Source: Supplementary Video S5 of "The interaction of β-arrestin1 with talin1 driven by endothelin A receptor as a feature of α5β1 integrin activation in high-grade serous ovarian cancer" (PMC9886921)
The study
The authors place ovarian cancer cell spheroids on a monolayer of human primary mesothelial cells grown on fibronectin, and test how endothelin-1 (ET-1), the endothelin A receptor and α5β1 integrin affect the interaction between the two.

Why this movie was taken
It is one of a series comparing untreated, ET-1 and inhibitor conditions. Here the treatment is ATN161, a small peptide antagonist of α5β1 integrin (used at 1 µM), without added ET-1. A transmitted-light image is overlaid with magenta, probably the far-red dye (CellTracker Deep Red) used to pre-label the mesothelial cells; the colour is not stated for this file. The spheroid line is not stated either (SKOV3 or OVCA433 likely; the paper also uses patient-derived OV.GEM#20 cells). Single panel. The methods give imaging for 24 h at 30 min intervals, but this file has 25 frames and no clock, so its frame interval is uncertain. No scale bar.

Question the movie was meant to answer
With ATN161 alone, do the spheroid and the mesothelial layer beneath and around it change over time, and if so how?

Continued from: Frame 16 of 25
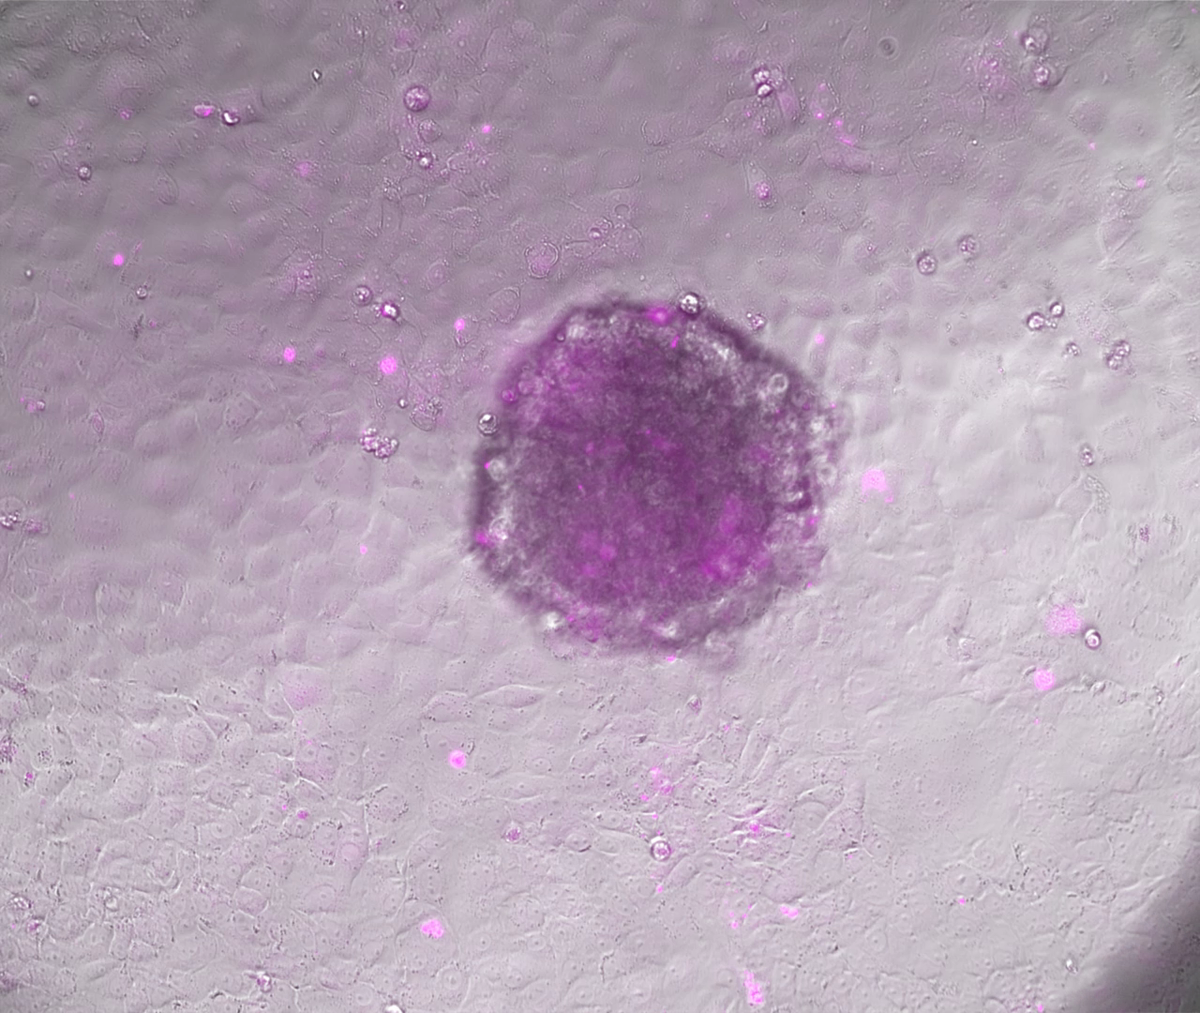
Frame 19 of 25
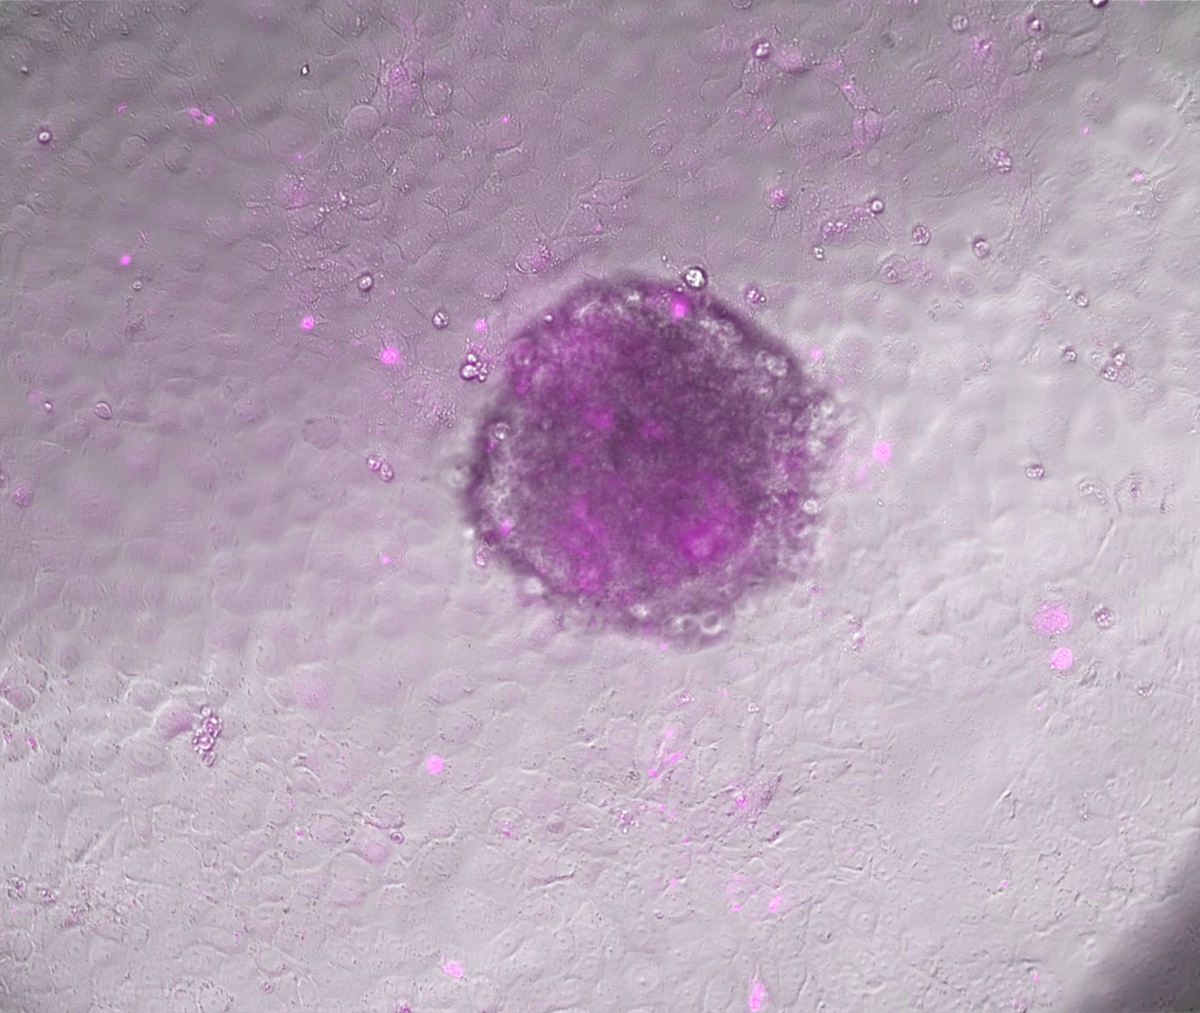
The spheroid still holds together without spreading: relative to the sheet it continues a small upward shift, by a few percent of its diameter, while its width stays nearly constant, and the sheet it uncovers shows no obvious gap. Labelled cells around it move in differing directions, so weak anchorage to a slowly rearranging layer remains plausible.

The layer beneath is also changing. The dye under the spheroid, at first an even mosaic of cells, gathers into brighter patches low on both sides, and a small dim spot becomes visible near the middle by frame 19. Mesothelial cells may be crowding together and leaving thinner places, but the spot is still too slight to call an opening, and a focus change could contribute.

Its outer cells are remodelling as well. The rounded cell left at the upper-left edge loses its prominence and comes to lie within the outline, suggesting re-incorporation or being overlapped as the margin shifts. Two vesicle-like or rounded cells become distinct at the lower edge, while the right side stays ragged without extending lasting processes.

The nearby beaded cluster shrinks to a compact pair, and other clusters appear beside the spheroid and farther away, consistent with blebbing or mobile debris. Rounded cells turn over rather than clearly accumulate, so my earlier suggestion of increasing loosening or death is weaker.

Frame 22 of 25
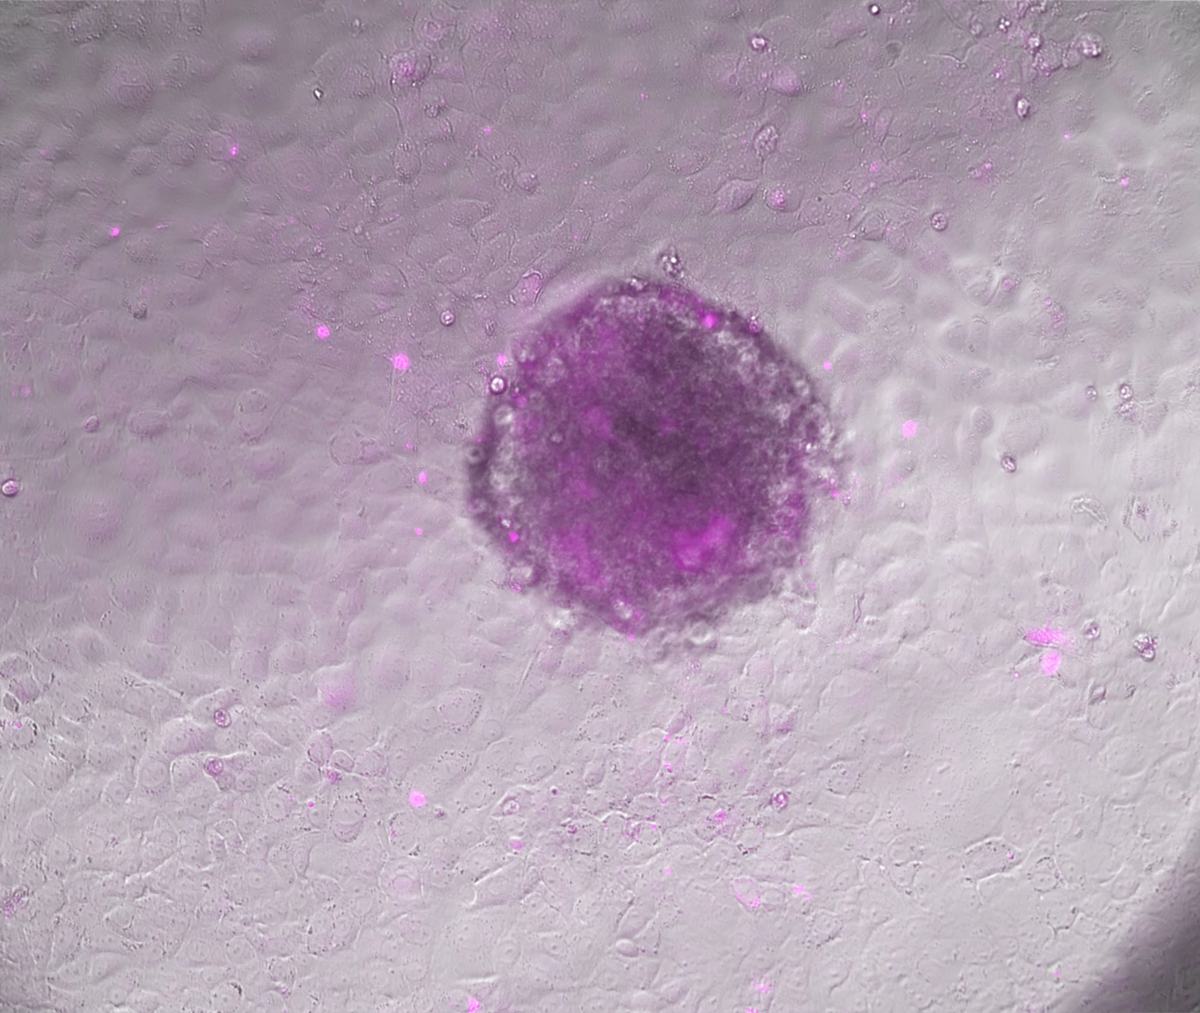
A gap now seems to open in the mesothelial layer beneath the spheroid. The dim spot near its middle becomes distinct by frame 20 and wider by frame 22, when the dye there falls below the spheroid's typical level while bright patches remain around it. The transmitted light does not darken there relative to the other side of the spheroid, so a local increase in density is unlikely to explain it. Mesothelial cells pulled or crawling aside would fit best; cell loss or a focus change is possible.

The spheroid's small upward shift has largely stopped, and it remains cohesive with almost the same width, so any opening forms under it without outward spreading. Around it, labelled cells at the upper left move toward the spheroid, while one on the right moves away and another below moves farther off. No cleared zone appears outside its edge, where local rearrangement fits better than radial clearance.

The margin keeps turning over. At the top, a round refractile cell becomes granular by frame 20, then an irregular beaded clump that persists, consistent with blebbing and perhaps death. The cluster beside the upper-left edge gives way to one round cell that ends against the spheroid, by separation or replacement, while the compact pair farther out dwindles to a small dyed remnant.

Farther right, one of two neighbouring dyed cells elongates in the current frame, so shape change remains possible under ATN161, although spreading cannot yet be distinguished from collapse. The distant lower-left bead cluster shrinks to a compact granular body by frame 21, favouring a dying cell or its fragments.

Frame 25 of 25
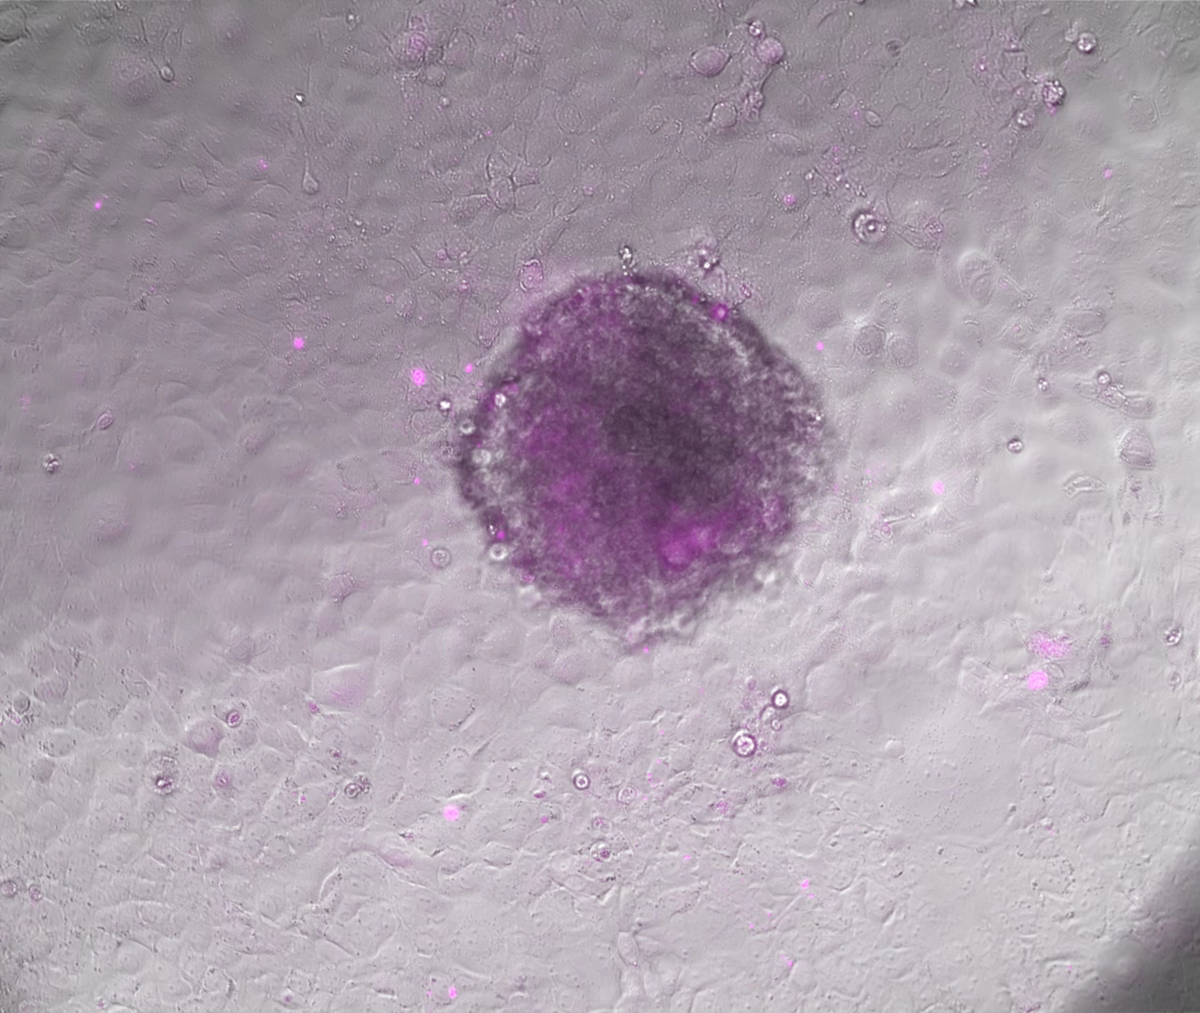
The gap beneath the spheroid widens through the last frames. By frame 25 it is an irregular dye-poor area roughly a third of the spheroid's diameter long, just off its centre, bordered by stronger dye on the left and low on the right. This is most simply read as mesothelial cells displaced from under the spheroid and crowded at the gap's edge, so some clearance probably occurs despite ATN161; cell death or fading dye could add to it.

The spheroid itself ends the movie cohesive and unspread, having slid back to the left and slightly up with its width almost unchanged. Labelled cells again move in different directions, including one toward the spheroid and one away, and no cleared zone is visible outside its edge. The right margin becomes less jagged, so its earlier projections secured no outward spread.

Cells around it keep changing shape. A teardrop-shaped cell with a long tail is distinct at the upper left by frame 24, suggesting crawling within the sheet. Several round cells appear below the spheroid and at its left edge. One at the lower left is smooth in frame 23 and then granular, consistent with blebbing. The dyed cell that had elongated farther right becomes speckled, favouring breakdown, though flattening remains possible.

The opening shows that ATN161 does not fully stop the layer from parting here; whether it delays or limits this cannot be judged from one treated spheroid.

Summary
A spheroid holds together through contacts between its cells. To invade mesothelium it must grip the fibronectin beneath and pull cells aside, which in other work depends on α5β1 integrin and actomyosin. ATN161 should weaken that grip. Here the spheroid stays compact from frame 1 to frame 25 and shrinks slightly, by about 4% in diameter after frame 2. After an early field drift it moves over the sheet: rightward by about a tenth of its diameter up to frame 13, then upward and back to the left, ending roughly an eighth of a diameter from its start, mostly upward. Labelled cells around it move in differing directions, so it probably rests on a slowly rearranging layer. Its rim is active: rounded cells come and go, and a fan of processes around frame 13 later retracts. Outside its edge the sheet stays continuous, but beneath it the mesothelial dye, an even mosaic at frame 1, becomes patchy and parts from about frames 19 to 20, leaving a dye-poor gap that widens to frame 25. Elapsed time is uncertain: about 12 h if the frames are 30 min apart, or 24 h if the file spans the full experiment.

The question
With ATN161 alone the spheroid does not spread, and no cleared ring opens around it (frames 1, 5, 13, 19 and 25). The layer beneath does change: a gap appears late and reaches roughly a third of the spheroid's diameter in length. Since clearance in such assays is measured as the dye-free area beneath the spheroid (PMC10804625), this is probably partial, late clearance rather than none. The untreated movie of this set shows a spheroid that also stays compact, over a sharper gap that is present from the first frame and at least doubles. So the lack of spreading here cannot be credited to ATN161. The later gap would fit delayed clearance, but the untreated layer began with a hole, the frame intervals may differ, and each condition is one spheroid. With ET-1 alone, a fringe of processes or cells spreads from the spheroid's edge by the end, which is not seen here.

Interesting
First, the gap opens inside the footprint, near the centre, without the spheroid spreading. Contraction beneath the spheroid may drag cells aside through grip that escapes ATN161, or mesothelial cells may crawl or die. I am fairly confident that dye is lost locally, because the transmitted light does not darken there relative to the other side; the mechanism is a guess. Confocal sections with a genetic mesothelial label and a range of ATN161 doses would help.

Second, the spheroid moves as a unit and partly reverses. This could mean weak anchorage, with the layer carrying it. I am fairly sure it moves relative to the sheet, but unsure what drives it. Tracking sheet cells and spheroid together, with traction force imaging or a wash-off adhesion test, would help. A strong dye patch low on its right side is present from the early frames and later borders the gap, so displaced mesothelial cells may be crowding there; dye-retaining dying cells are the alternative.

Third, large bright dyed bodies on the sheet fall from about 20 to 25 early on to about 5 at the end, while small specks do not decline. Dying cells may fragment and be engulfed by neighbours, or detach. Fading dye contributes, since some persisting cells dim. Fragmentation is moderately likely; engulfment is a guess. Caspase and pH-sensitive dyes, with a vehicle control, would test both.

